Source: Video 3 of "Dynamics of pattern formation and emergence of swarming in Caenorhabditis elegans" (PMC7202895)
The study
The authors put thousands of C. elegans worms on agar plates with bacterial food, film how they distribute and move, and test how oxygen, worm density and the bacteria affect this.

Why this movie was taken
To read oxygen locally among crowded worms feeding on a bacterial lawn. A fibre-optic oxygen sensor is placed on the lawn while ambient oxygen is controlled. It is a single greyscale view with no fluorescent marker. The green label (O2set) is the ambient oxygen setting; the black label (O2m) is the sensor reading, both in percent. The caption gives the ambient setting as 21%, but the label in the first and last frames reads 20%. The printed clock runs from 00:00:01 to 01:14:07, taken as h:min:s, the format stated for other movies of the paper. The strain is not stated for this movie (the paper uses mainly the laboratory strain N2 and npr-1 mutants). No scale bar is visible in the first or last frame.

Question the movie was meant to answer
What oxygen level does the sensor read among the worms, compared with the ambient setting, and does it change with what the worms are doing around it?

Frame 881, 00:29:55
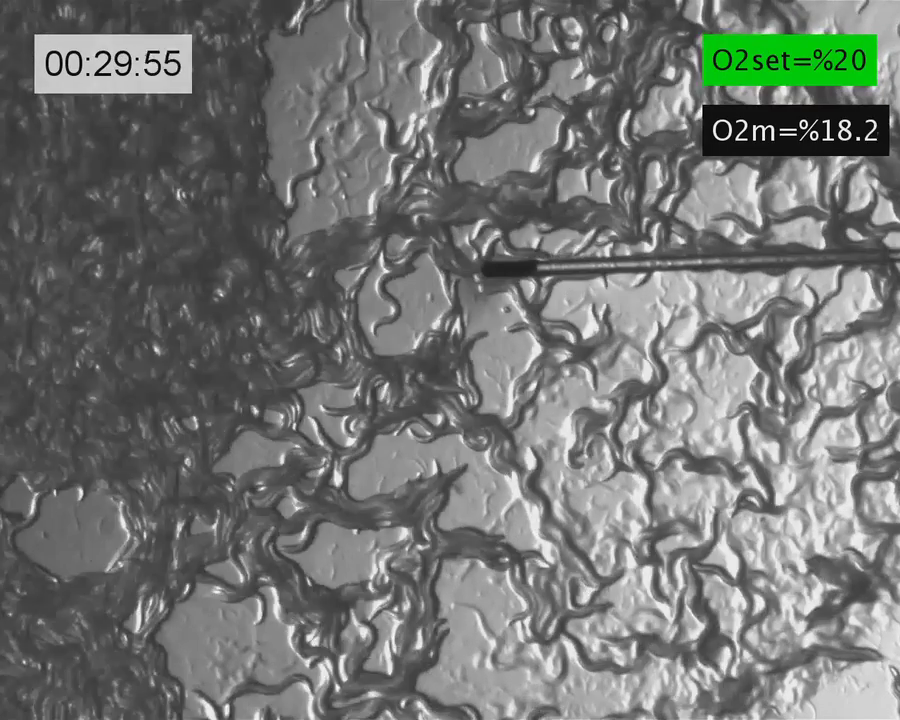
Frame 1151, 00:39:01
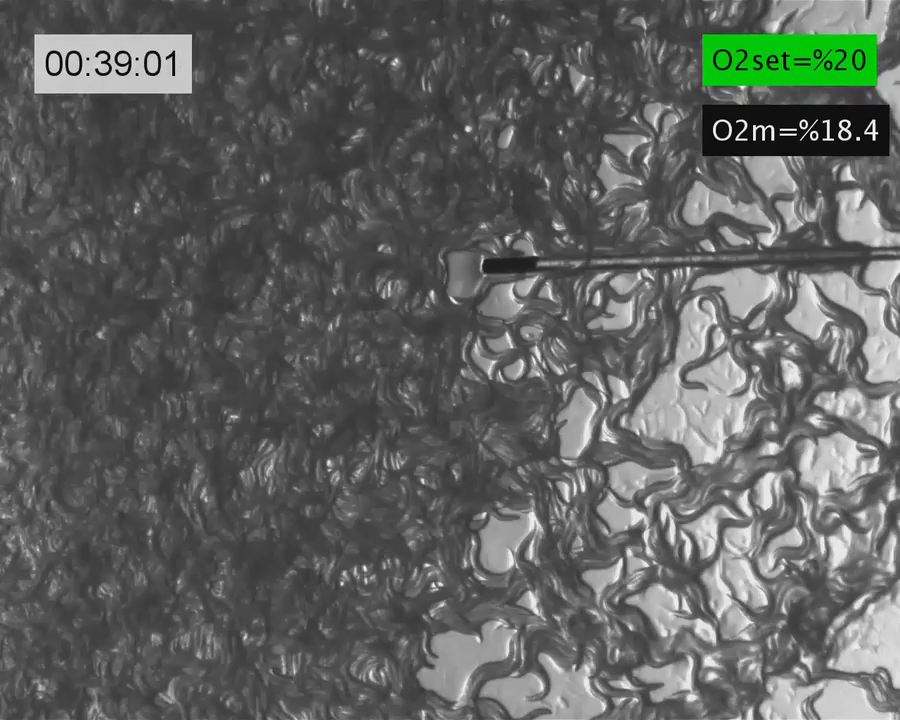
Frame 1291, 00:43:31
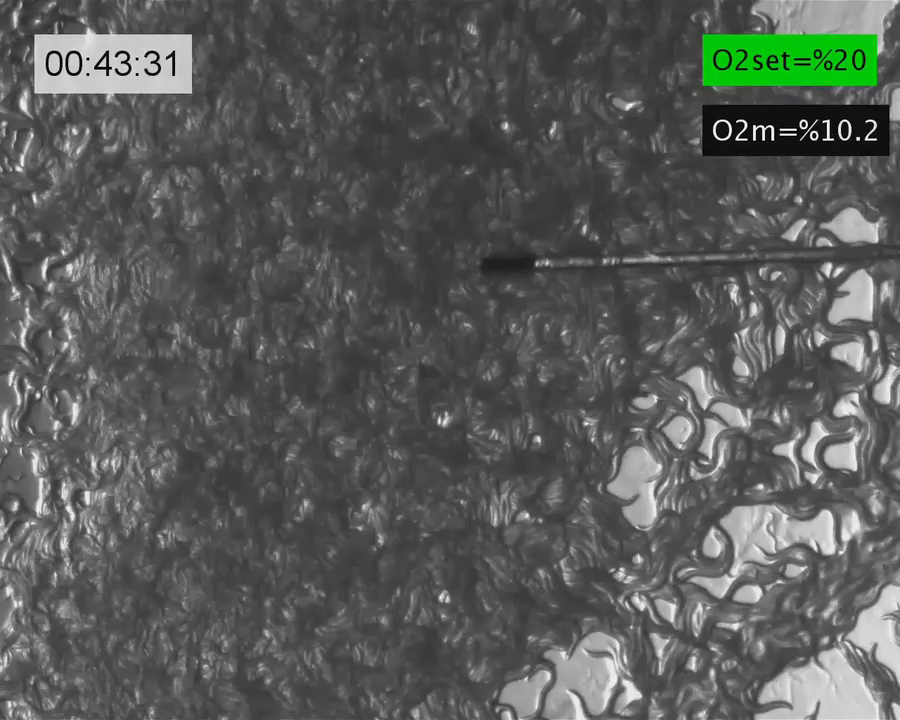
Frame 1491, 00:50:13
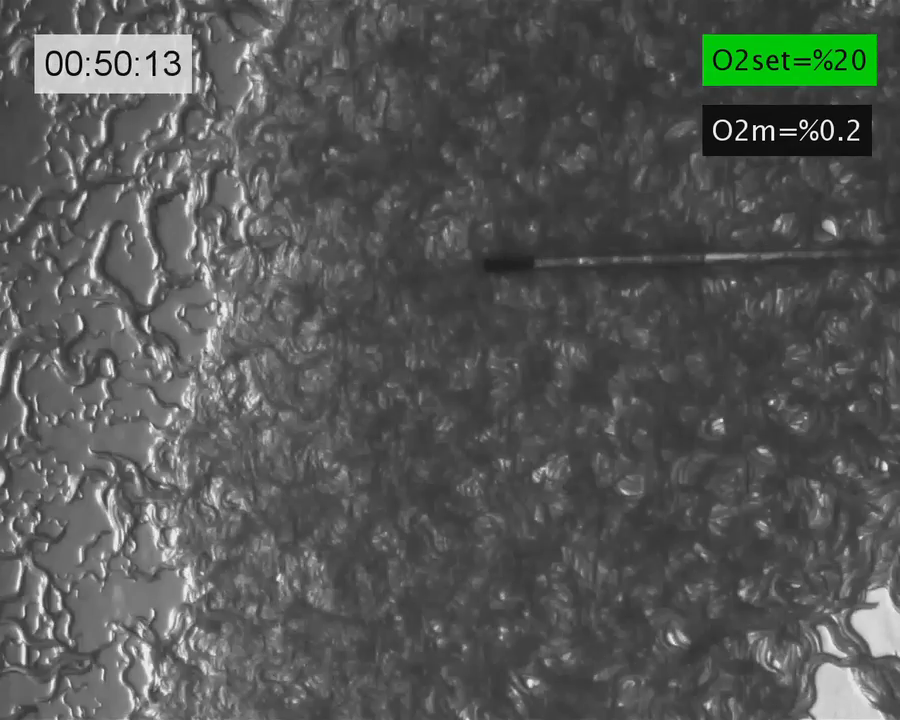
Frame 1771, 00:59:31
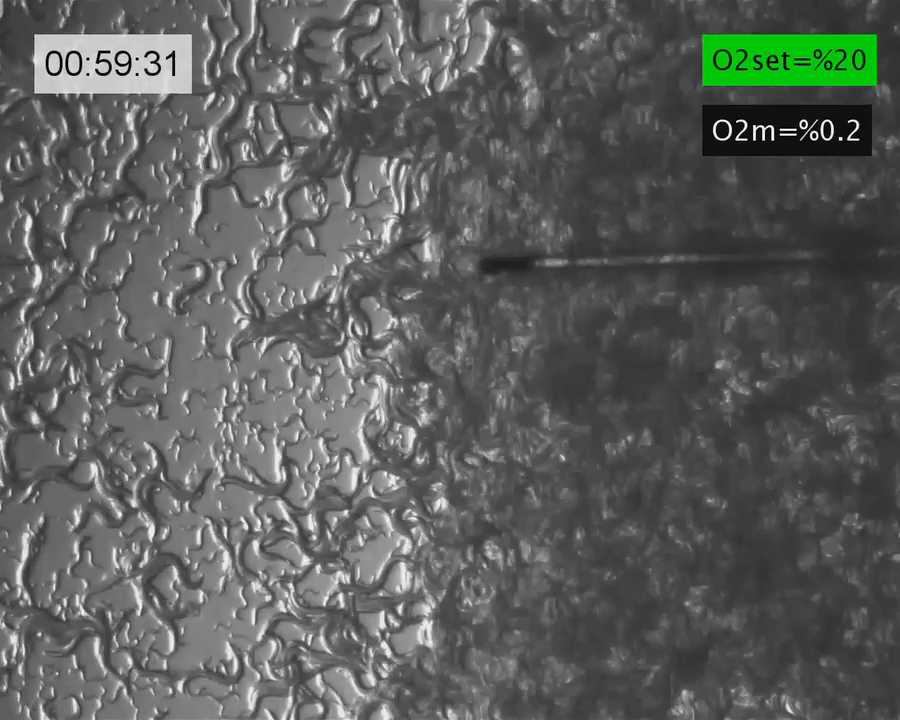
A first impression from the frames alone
Oxygen collapses like a switch after the worms have already covered the tip. Seen: the sheet surrounds the tip while it still reads 17.6% (00:40:31 to 00:40:43), then oxygen falls to 5.2% in 24 s, rebounds to 7.2%, and reaches 0.2% by 00:42:19. Packing seen from above changes little during the fall. Knowledge: in a respiring layer, the oxygen minimum depends steeply on thickness, and zero is reached at a finite critical depth. Inference: the crowd crosses a second, vertical transition from a ventilated single layer to a multilayer pile, which top-view density misses. The lag behind first coverage is the unusual part.

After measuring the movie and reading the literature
Oxygen drop probably marks the sensor being submerged
In one recorded event, the oxygen reading collapses about a minute after worms close in around the probe as seen from above, probably because the tip stayed partly in air until worms and liquid covered it, which is how the paper already explains the drop.

A dense sheet of feeding worms advances over a fixed oxygen probe. The first reader saw the tip surrounded while still reading 17.6%, then a collapse, and proposed a hidden transition from a ventilated single layer to an oxygen-starved pile. Two tests that would settle this cannot be run here: pile thickness and tip wetting are not measurable from one top view, and there is only one entry event.

The numbers are right: 17.6% until 00:40:43, 5.2% at 00:41:07, a brief 7.2%, then 0.2% at 00:42:19. A slower dip to 16.4% came first. Bare lawn around the tip vanishes some 50-60 s before the steepest drop, so a delay behind encirclement exists.

But encircled is probably not covered. Until frame 1205 the black cap looks crisp, with an intermittent glint on its end; from 1209 it looks blurred and shaded, and oxygen starts falling in that frame. I infer that worms ringed a probe still partly in air, then overtopped it. On exit, with similar bare lawn near the tip, readings are 0-6.8% instead of 16.8-18.8%, in all 9 settings tried, then jump from 1.2 to 13.8% in one step. That fits a clinging film that breaks, although front and rear of the swarm also differ in bacteria. Large oxygen steps agree in direction with glint in 11 of 13 cases, but 7 of those are from the exit, and before it only 4 of 6 agree.

Some measurements go against me. Of nine rebounds while covered, only two show a raised glint and none a sharper cap. Two frames before the fall lack the glint yet read 16.4-17.0%. Glint does not track oxygen across covered frames. Hidden air pockets could explain rebounds, but so could real oxygen changes inside the pile. I therefore put submersion at about 75% and a true thickness transition at about 15%. A slow sensor is excluded as the cause of a minute's delay by its fast steps.

The paper already covers this event. Figure 2a plots the trace and its legend attributes the sudden drop to complete coverage of the fibre. Methods warn that the probe must be entirely in swarm fluid, that exposed coating admits oxygen, and that a meniscus affects removal. Suspension without worms gives an equally abrupt drop on insertion. Ding et al. doubt that worm respiration alone makes such steep gradients. What remains is a lag measured once, and no basis for a critical thickness.

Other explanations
1) The reader's thickness transition, from ventilated single layer to multilayer pile past a critical depth. Needs a thickness measurement, which cannot be made here. For: material does rise over the probe at that time; rebounds occur without visible re-exposure (7 of 9 by glint, 9 of 9 by sharpness), so oxygen can vary inside a covered region. Against: the tip looks exposed just before the fall, so 17.6% is not clearly a reading from inside a thin layer; the paper gives a measurement caveat that accounts for it. About 15%, alone or as main cause. 
2) Slow sensor or display lag as cause of the 50-60 s delay: changes of 9-15 points in one 6-12 s step, both directions, exclude it; a one-step lag is possible. About 3%. 
3) Small air pockets or bubbles moved by the worms: a form of partial air exposure, could explain rebounds that top view misses; not resolvable. Counted within the best explanation. 
4) Bacteria in the liquid, not worms, remove the oxygen: fits the data and favoured by the paper, since suspension alone gives an abrupt fall on insertion. It concerns who consumes oxygen, not the timing. 
5) Other causes, e.g. fluid mixing or local respiration bursts: about 7%.

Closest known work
PMC7202895 (source paper, opened): same trace, same explanation; what is left as new is only the lag and the entry/exit difference as numbers, from one event. PMC6522220 (Ding et al., eLife 2019, passages opened): cites low O2 in clumps reported by Rogers et al. 2006 and argues that gradients so steep are unlikely by reaction-diffusion through worm tissue; no probe entry event. Rogers 2006 and Gray 2004 are cited there; not opened. PMC12056250 (oxygen in E. coli biofilm channels): only the abstract opening seen in a check, different system. Searches: checks.

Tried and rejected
Glint as a general predictor of O2 in covered frames: inside the shift null in 9 of 9 settings. Cap sharpness in covered frames: 0.24 with the pre-fall frames, 0.12 after frame 1245, -0.03 in 1209-1305, so the first value leans on the entry itself; dropped as independent support. Cap darkness correlates at -0.59 (darker cap at higher O2), below its shift null, -0.45 after frame 1245; agrees with less veiling over the cap but lighting drift was not excluded, so not used. Motion: no correlation, -0.01. Change of bare lawn within 25 px agrees with O2 steps in only 7 of 13. Whole-movie correlations (0.78-0.89) just follow the slow passage of the swarm. Label reading: template matching misread '9' as '0' in early frames; corrected; key interval read by eye.

